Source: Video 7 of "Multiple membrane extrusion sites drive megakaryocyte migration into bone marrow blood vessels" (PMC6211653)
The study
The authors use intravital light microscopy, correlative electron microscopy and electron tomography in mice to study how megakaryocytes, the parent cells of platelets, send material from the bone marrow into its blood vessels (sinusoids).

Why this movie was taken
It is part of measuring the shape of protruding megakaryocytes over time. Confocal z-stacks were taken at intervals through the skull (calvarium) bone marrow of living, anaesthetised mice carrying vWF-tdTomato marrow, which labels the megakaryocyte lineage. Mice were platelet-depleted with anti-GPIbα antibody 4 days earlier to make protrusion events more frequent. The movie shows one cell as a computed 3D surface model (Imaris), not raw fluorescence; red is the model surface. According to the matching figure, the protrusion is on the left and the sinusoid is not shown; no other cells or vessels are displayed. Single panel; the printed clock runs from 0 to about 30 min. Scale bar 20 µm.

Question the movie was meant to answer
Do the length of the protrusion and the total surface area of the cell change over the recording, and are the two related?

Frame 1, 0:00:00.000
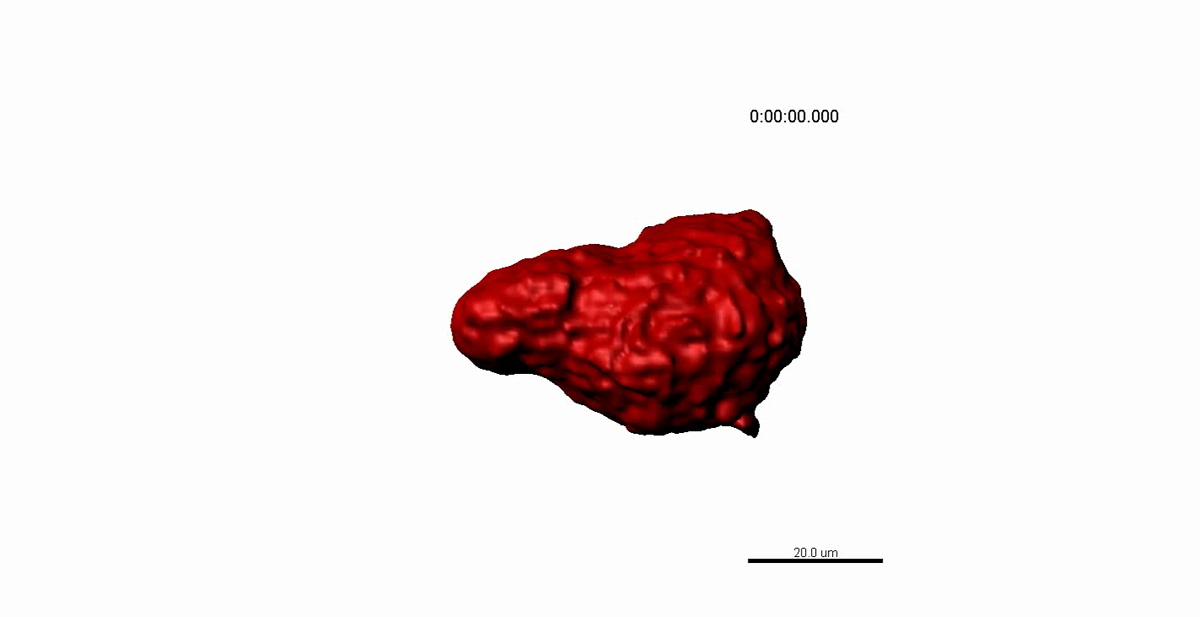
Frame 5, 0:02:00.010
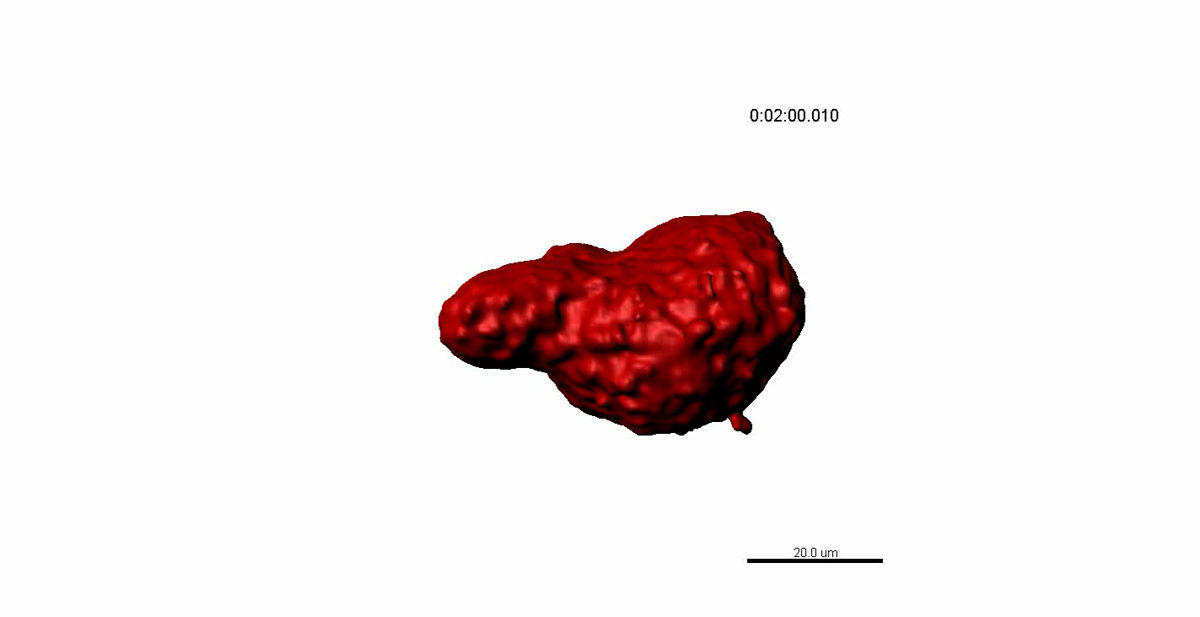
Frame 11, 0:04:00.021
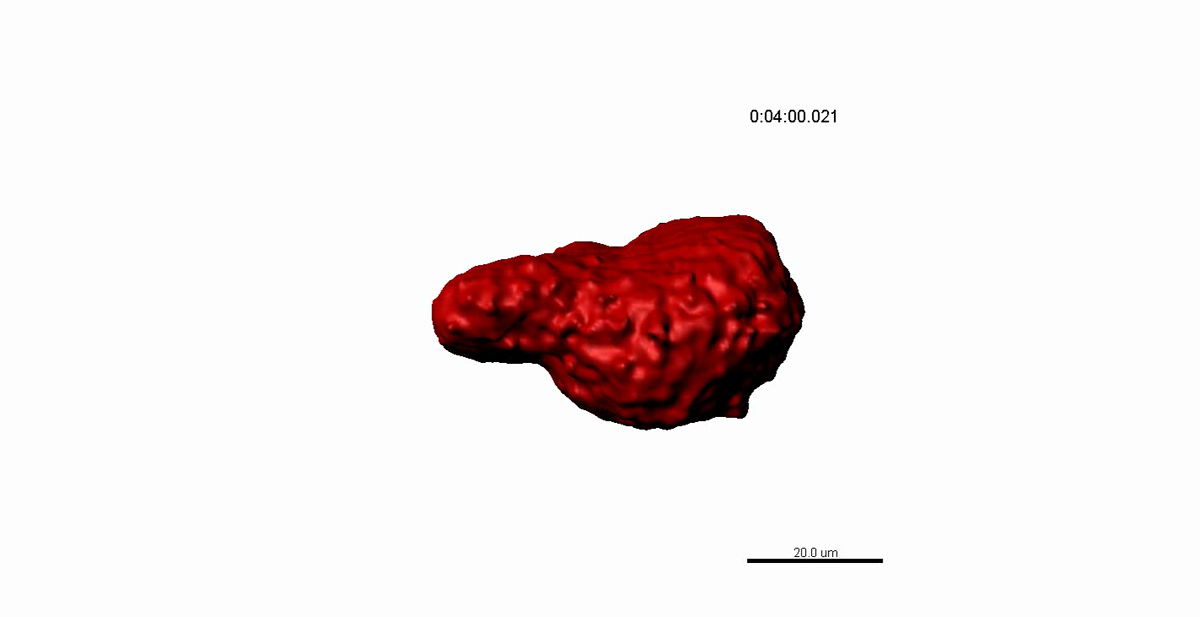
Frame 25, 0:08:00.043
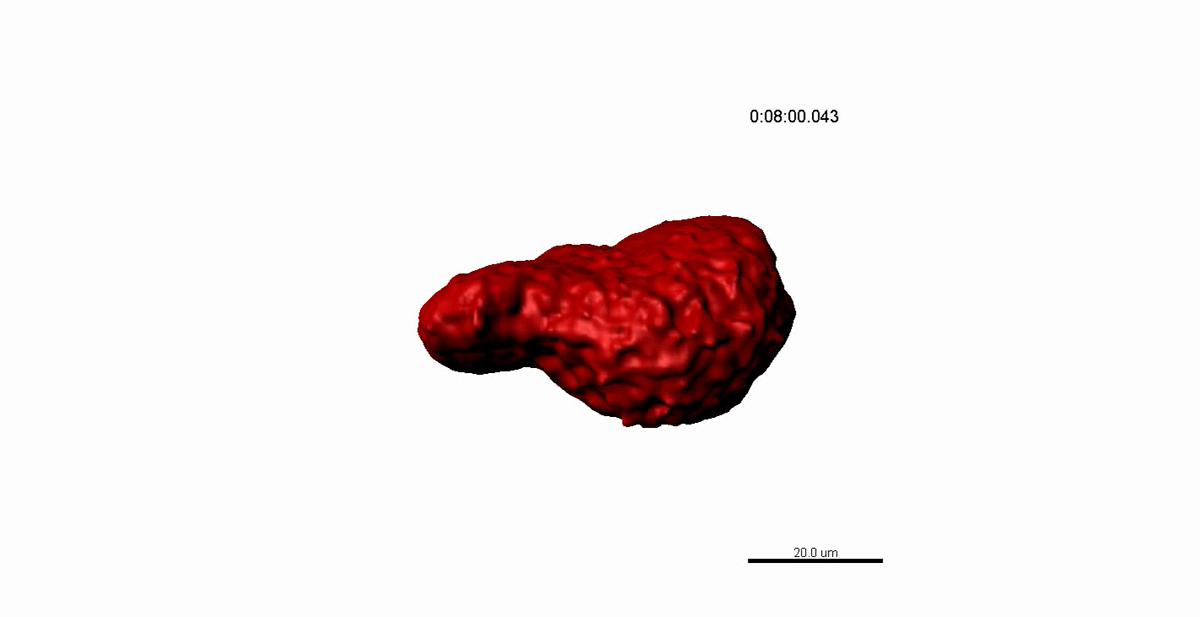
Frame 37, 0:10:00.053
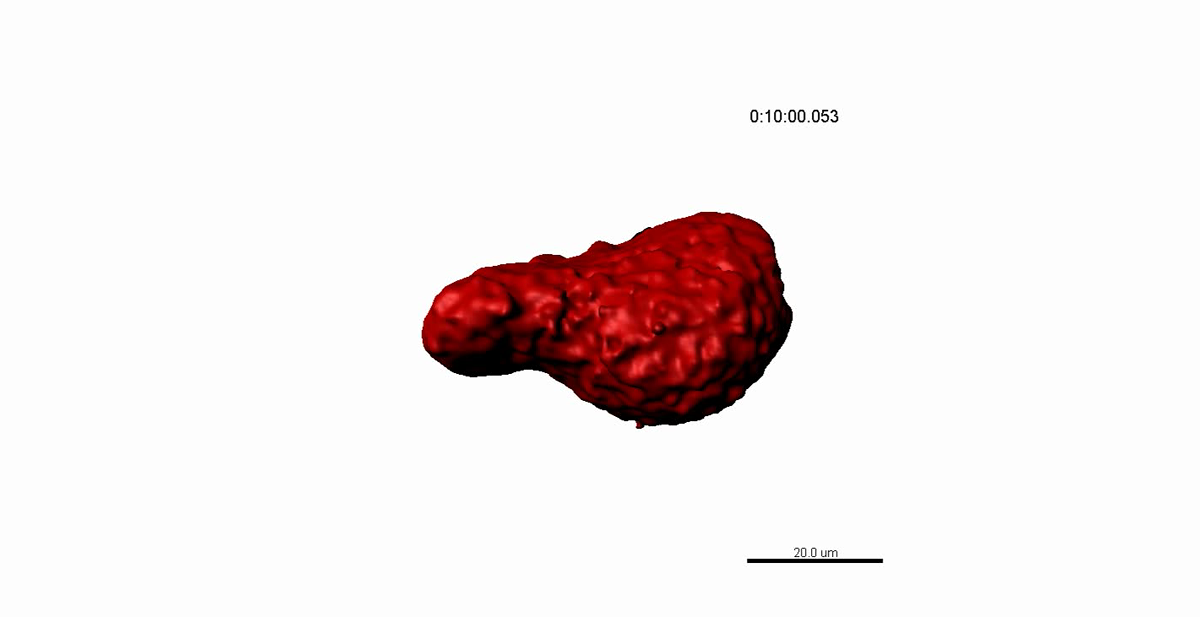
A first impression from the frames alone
The waist stays at nearly the same place for 30 min while its width changes several-fold and the tip travels about 25 µm. Frames: the shoulder or narrowest point stays within roughly 3 µm of one position in the field from the first shoulder to the last frame. The tip ranges over about 25 µm and the waist goes from about 15 to 3 to 15 µm. The site is therefore marked before the obvious constriction begins and keeps its place after reopening. Inference: this points to an external landmark with variable calibre, such as a compliant passage through the endothelium, or to a stable contractile ring in the cell. The notes rejected a rigid pore because of the changing width, but a distensible pore fits both the fixed place and the changing width.

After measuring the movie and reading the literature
Protrusion's narrow neck stays put, changes width
In one platelet-making cell, the neck behind a protruding lobe stayed within about 5 µm of one place for half an hour while it thinned and widened, but the cell body also barely moved, so this movie cannot show what holds the neck there.

The tests that would decide this cannot be run: the movie shows no vessel wall, no actin or myosin, and one projection of a surface model. It is one cell, with 16 independent surfaces.

A megakaryocyte in marrow pushes a lobe towards a blood sinusoid. The first reader saw that the neck behind the lobe holds its place while changing width, and suggested a compliant passage through the vessel wall or a contractile ring.

The shape change is real. The tip ranges over 25.2 µm. A waist can be measured in 10 of 16 surfaces; its width goes from 15.2 µm at 12 min to 5.4 at 20, 9.8 at 22-24, 2.8 at 26 and 15.4 at 30 min. The 26 min surface has a flat-cut spur and its neck is near the optical limit, but narrowing and reopening remain without it.

Several measurements cut against the reading. In 6 of 16 surfaces (0-10 min) there is only a shoulder on one edge, so the site is not clearly marked beforehand. Position scatters over 4.8 µm, not 3, and shifts slightly with the tip (slope 0.11, p = 0.002 over 2-30 min; weaker, p = 0.053, over 12-30 min). Above all, the body is also still, and the waist scatters equally in field and body frames (1.45 and 1.48 µm). A still body with a moving lobe gives a still neck anyway. The waist does sit about 6 µm ahead of the fitted body edge, which leaves room for a wall crossing without showing one.

The best reading is an anchored body extending and partly withdrawing a lobe through one exit site. Width tracks tip position (r = 0.94; 0.82 from 12 min without 26 min), but the neck widens from 5.4 to 9.8 µm between 20 and 22 min with the tip almost still, so stretch is not the whole story. What anchors the cell and sets the width is untested.

No other movie can test it. Video 4 is consistent but crude; Video 5, fixed EM, shows necks near the wall in two other cells.

The source already says the cell is anchored and static at its exit site and draws the neck at the endothelium. It plots length and area, not the neck. Later papers add stretched endothelium and anchoring matrix cages. What is left as new is small: a single-cell time course of neck place and reversible width.

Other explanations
(1) A compliant endothelial passage sets site and width (about 40% that it contributes; compatible with the best explanation). For: waist about 6 µm ahead of the body edge; EM of other cells shows endothelium gripping the exit. Against: equal scatter in field and body frames, slight shift with the tip, and a 4.3 µm mean pore in control mice in PMC12507435, well below 15 µm. Untested.

(2) Contractile ring in the cell (about 10%). For: width falls to 5.4 µm, perhaps 2.8. Against: no direct evidence; it would have to relax twice (20-22 and 26-30 min). The source found no extensive actin at leading edge or rear, but did not test the neck here.

(3) Passive stretching by tip extension or flow as sole cause of width change (about 35%). For: r = 0.82-0.94. Against: the 20-22 min reopening.

(4) Surface or motion artefact: about 25% for the 26 min surface (flat-cut spur; largest step in the movie), under 5% for the whole pattern, which persists without that surface.

(5) Plain geometry: any still body with a moving lobe has a still neck (about 50% that nothing more is needed for the fixed place). For: the frame test. Against: the 6 µm offset from the fitted body edge, which is only suggestive.

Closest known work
Nearest: PMC6211653 (source, opened): same cell, and already argues for a static anchored exit site. Left as new: the waist position and reversible width over time in 1 cell.
PMC12507435 (opened, passages): matrix cages anchor megakaryocyte bodies to the sinusoid; mean pore 4.3 µm in controls. Explains a still body; no neck width over time in passages read.
PMC8063926 (opened, passages): no pre-formed pores; endothelium stretches and ruptures into a transcellular pore, with anchoring filaments. Fixed tissue.
PMC5481742 (opened, passages): live two-photon imaging of protrusions; no neck measurement in passages read.
PMC9012751 (not opened, search abstract only): podosomes and myosin IIA; not a neck study.

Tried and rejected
Global minimum chord at 0-10 min rejected (runs to search limit); lower-shoulder chord used instead. Upper notch is no fixed landmark (range 15.4 µm). Field versus body frame did not separate an outside landmark from one on the cell. Body-edge geometry alone missed a 6 µm offset. Dropping 26 min kept the pattern. Video 4 shift check read near zero but may be biased by the burned-in outline, so not used. First silhouette script failed and was rewritten. Searches found no live neck-width series; only open-access titles and abstracts were searched, so absence is weak evidence.

